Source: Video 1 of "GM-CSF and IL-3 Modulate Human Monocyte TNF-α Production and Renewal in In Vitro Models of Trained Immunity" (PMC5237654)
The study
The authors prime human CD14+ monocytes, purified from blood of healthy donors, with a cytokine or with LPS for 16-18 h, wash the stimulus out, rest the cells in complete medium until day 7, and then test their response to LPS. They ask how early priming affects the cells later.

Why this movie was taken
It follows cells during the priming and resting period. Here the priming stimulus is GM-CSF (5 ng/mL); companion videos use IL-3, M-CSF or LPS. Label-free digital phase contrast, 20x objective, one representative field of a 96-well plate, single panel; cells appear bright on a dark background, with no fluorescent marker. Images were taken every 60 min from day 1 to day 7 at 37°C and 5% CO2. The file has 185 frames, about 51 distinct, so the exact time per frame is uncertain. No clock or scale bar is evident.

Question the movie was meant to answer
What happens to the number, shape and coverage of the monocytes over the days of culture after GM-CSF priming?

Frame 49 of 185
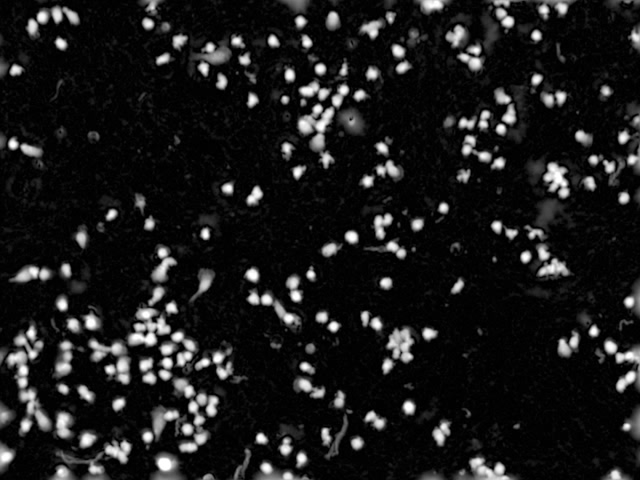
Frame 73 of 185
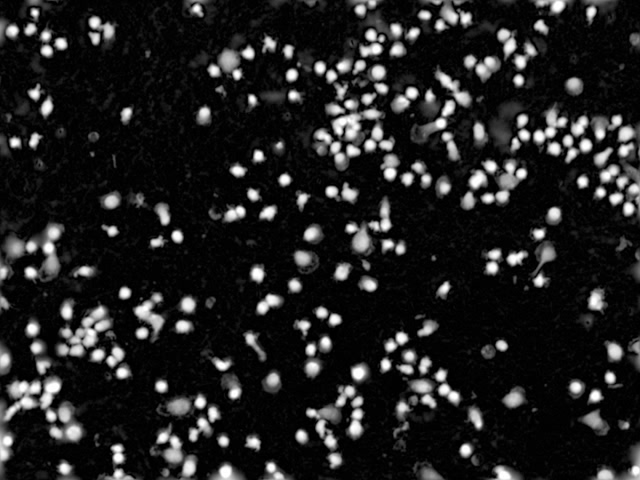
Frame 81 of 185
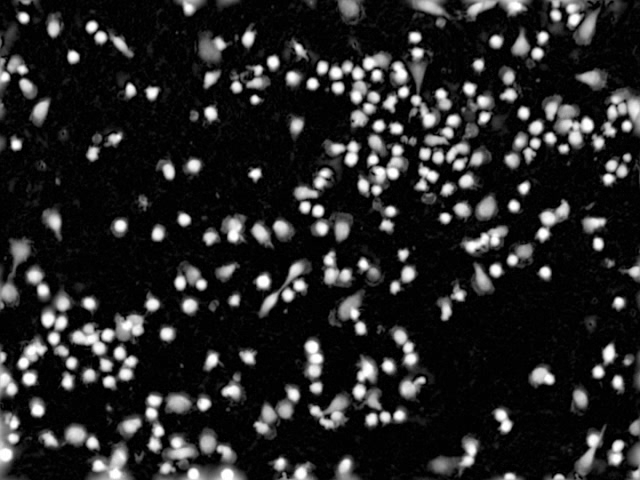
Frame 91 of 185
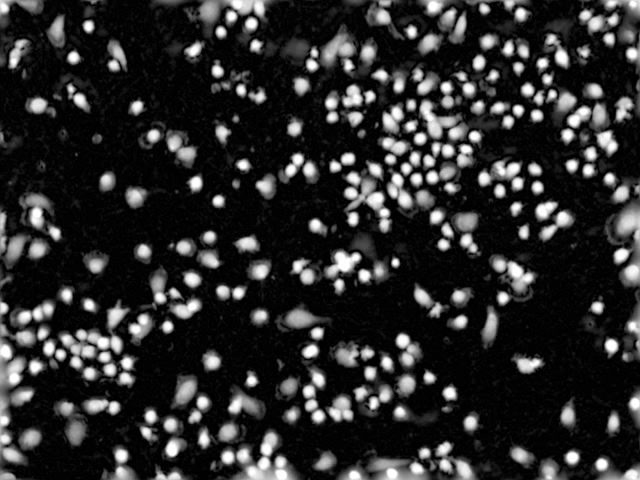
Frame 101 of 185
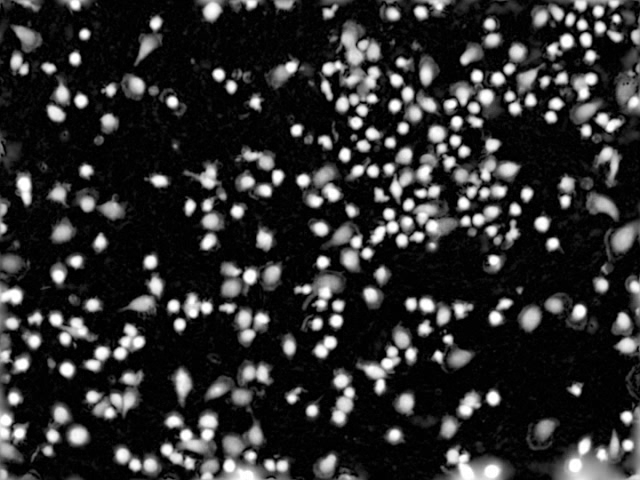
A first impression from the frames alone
Cell number rises for days after GM-CSF is washed out, and before the population enlarges. Seen: cells become clearly more numerous from about frame 31 to frame 98, while most stay small and compact. Widespread enlargement and thin fringes come later, after about frame 121. Established: most human monocytes are regarded as non-dividing, although a CD14+ subset can proliferate in vitro. Inference: a brief pulse may start an early expansion phase followed by a growth and spreading phase. Entry from outside the field and late settling remain open, because no division is resolved.

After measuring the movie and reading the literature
Primed monocyte numbers rise as cells begin enlarging
In one filmed field, human monocytes briefly exposed to GM-CSF become about 1.7 times more numerous over several days, as the source paper already reports, but the film cannot tell whether cells divided, settled late or crawled in, and cells start enlarging during the rise rather than clearly after it.

Whether these monocytes divide cannot be tested here: images are probably about 4 h apart, nothing marks DNA, and only one field per condition is shown. What can be tested is whether number rises, where, and how it relates to size.

Number rises. The file holds 37 distinct images. With thresholds tied to each image's own brightness, the GM-CSF field goes from 214 cells to 325 by frame 95 and 366 at the end, 1.73-fold with a within-field interval of 1.37-2.20. A second segmentation agrees. The same happens in the IL-3 field (231 to 357) and in neither M-CSF (138 to 123) nor LPS (248 to 180): two of two against none of two. The M-CSF field starts sparser, but the sparse half of the GM-CSF field still grows from 72 to 182 cells while the M-CSF field does not gain in either half.

The claimed order is weaker. Half the count gain comes before half the size gain, but the lag is clear of zero only in IL-3. Isolated cells in the GM-CSF field are already 54% larger at frames 64-95, and number keeps edging up after frame 100. The two changes overlap. In the M-CSF field cells enlarge almost as much (median 80 to 182 px) without any gain, while LPS cells hardly enlarge. So, in these fields, enlargement and gain are separable, though enlargement is not universal.

The source of the extra cells is open. For division: the paper reports c-Myc dependence and a raised MYC/MAFB ratio, and a dividing CD14+ subset is known by CFSE under M-CSF. Against division as the only source: most gain is in initially sparse tiles, and in IL-3 the border gains more (101 to 192) than the deep interior (66 to 87), which would suit entry or spreading; in GM-CSF the deep interior gains most (35 to 101). Seeding density also leaves room for late settling (my estimate). The authors' 15-field coverage argues against pure redistribution, but it measures area. I found no direct proliferation assay.

The source paper already states the cell-number increase and cites this movie; its coverage curve has most of the gain by day 4. What it lacks is a count over time and a split between number and size: here coverage grows 4.2-fold and number 1.7-fold. The nearest outside design, beta-glucan pulse and rest, attributes higher numbers to survival.

Verdict: a real rise, already published; order partly supported; cause untested. Whole-well nuclear counts with EdU on days 2-4, with M-CSF and unprimed wells, would decide.

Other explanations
1. Entry from outside the field (about 20% as main source). For: IL-3 border versus interior, sparse-tile gains; in GM-CSF the border band rises first (85 to 127 by about f64; interior 129 to 139). Against: in GM-CSF the deep interior ends up gaining most (35 to 101, 2.9-fold; border 108 to 175); 15-field coverage rises in 8 experiments (Fig 5E-F), but coverage is not number.
2. Late settling or re-attachment (about 20%). For: 10^5 cells seeded per well, by my estimate about 1,000 per field using assumed well area and field size, against about 214 counted; diffuse haze near clusters. Against: delayed, lasts days, absent in M-CSF and LPS. Cytokine-dependent adhesion not excluded.
3. Better survival: cannot raise a count above its start alone; it can explain the LPS loss and part of the contrast.
4. Detection or brightness artefact (about 5%): relative thresholds, area-based count and flat controls argue against it. Crowding falls with time (neighbour within 12 px: 32% to 3%), so early undercounting of clumps may inflate the ratio somewhat.
5. Contaminating lymphocytes: purity >95%; the net gain ends in large spread cells (inference). Not testable without a marker.

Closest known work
PMC5237654 (source, opened): same movie and same claim of cell-number increase. Left over: counts over time, and separating number from size.
PMC6284042 (opened), nearest outside paper by design: 24 h beta-glucan, wash, 6-day rest; up to 16-fold more cells than control, attributed to survival. Differs in stimulus and in comparing with dying controls, not with the starting number.
PMC2688256 (opened): CFSE-resolved proliferative CD14+CD16- human monocytes under continuous M-CSF for 9 days. Same idea of a dividing subset; no pulse and no number-versus-size timing.
PMC6284063 (opened in passages): DNA synthesis reported in trained human monocytes and discussed as endoreplication, so DNA synthesis need not mean division.
PMC9224710 and PMC12901406, opened in passages: nothing matching.

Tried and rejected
Repeated frames: one frame per held image used. Brightening (mean 17 to 69): replaced fixed by relative thresholds, rise persists. Strict two-phase order: not upheld (isolated cells +54% by f64-95; GM-CSF lag interval includes zero). My first reading that the IL-3 border and interior rise together was withdrawn: over the whole movie the border gains more. Starting density as the cause of the M-CSF difference: tested by tiles, not supported. Inflow: not excluded. Visual search for mitoses: none identifiable, and no positive control, so uninformative. Tracking across about 4 h gaps not attempted. Literature searches, open papers only: no report of a number-then-size order after a GM-CSF pulse.

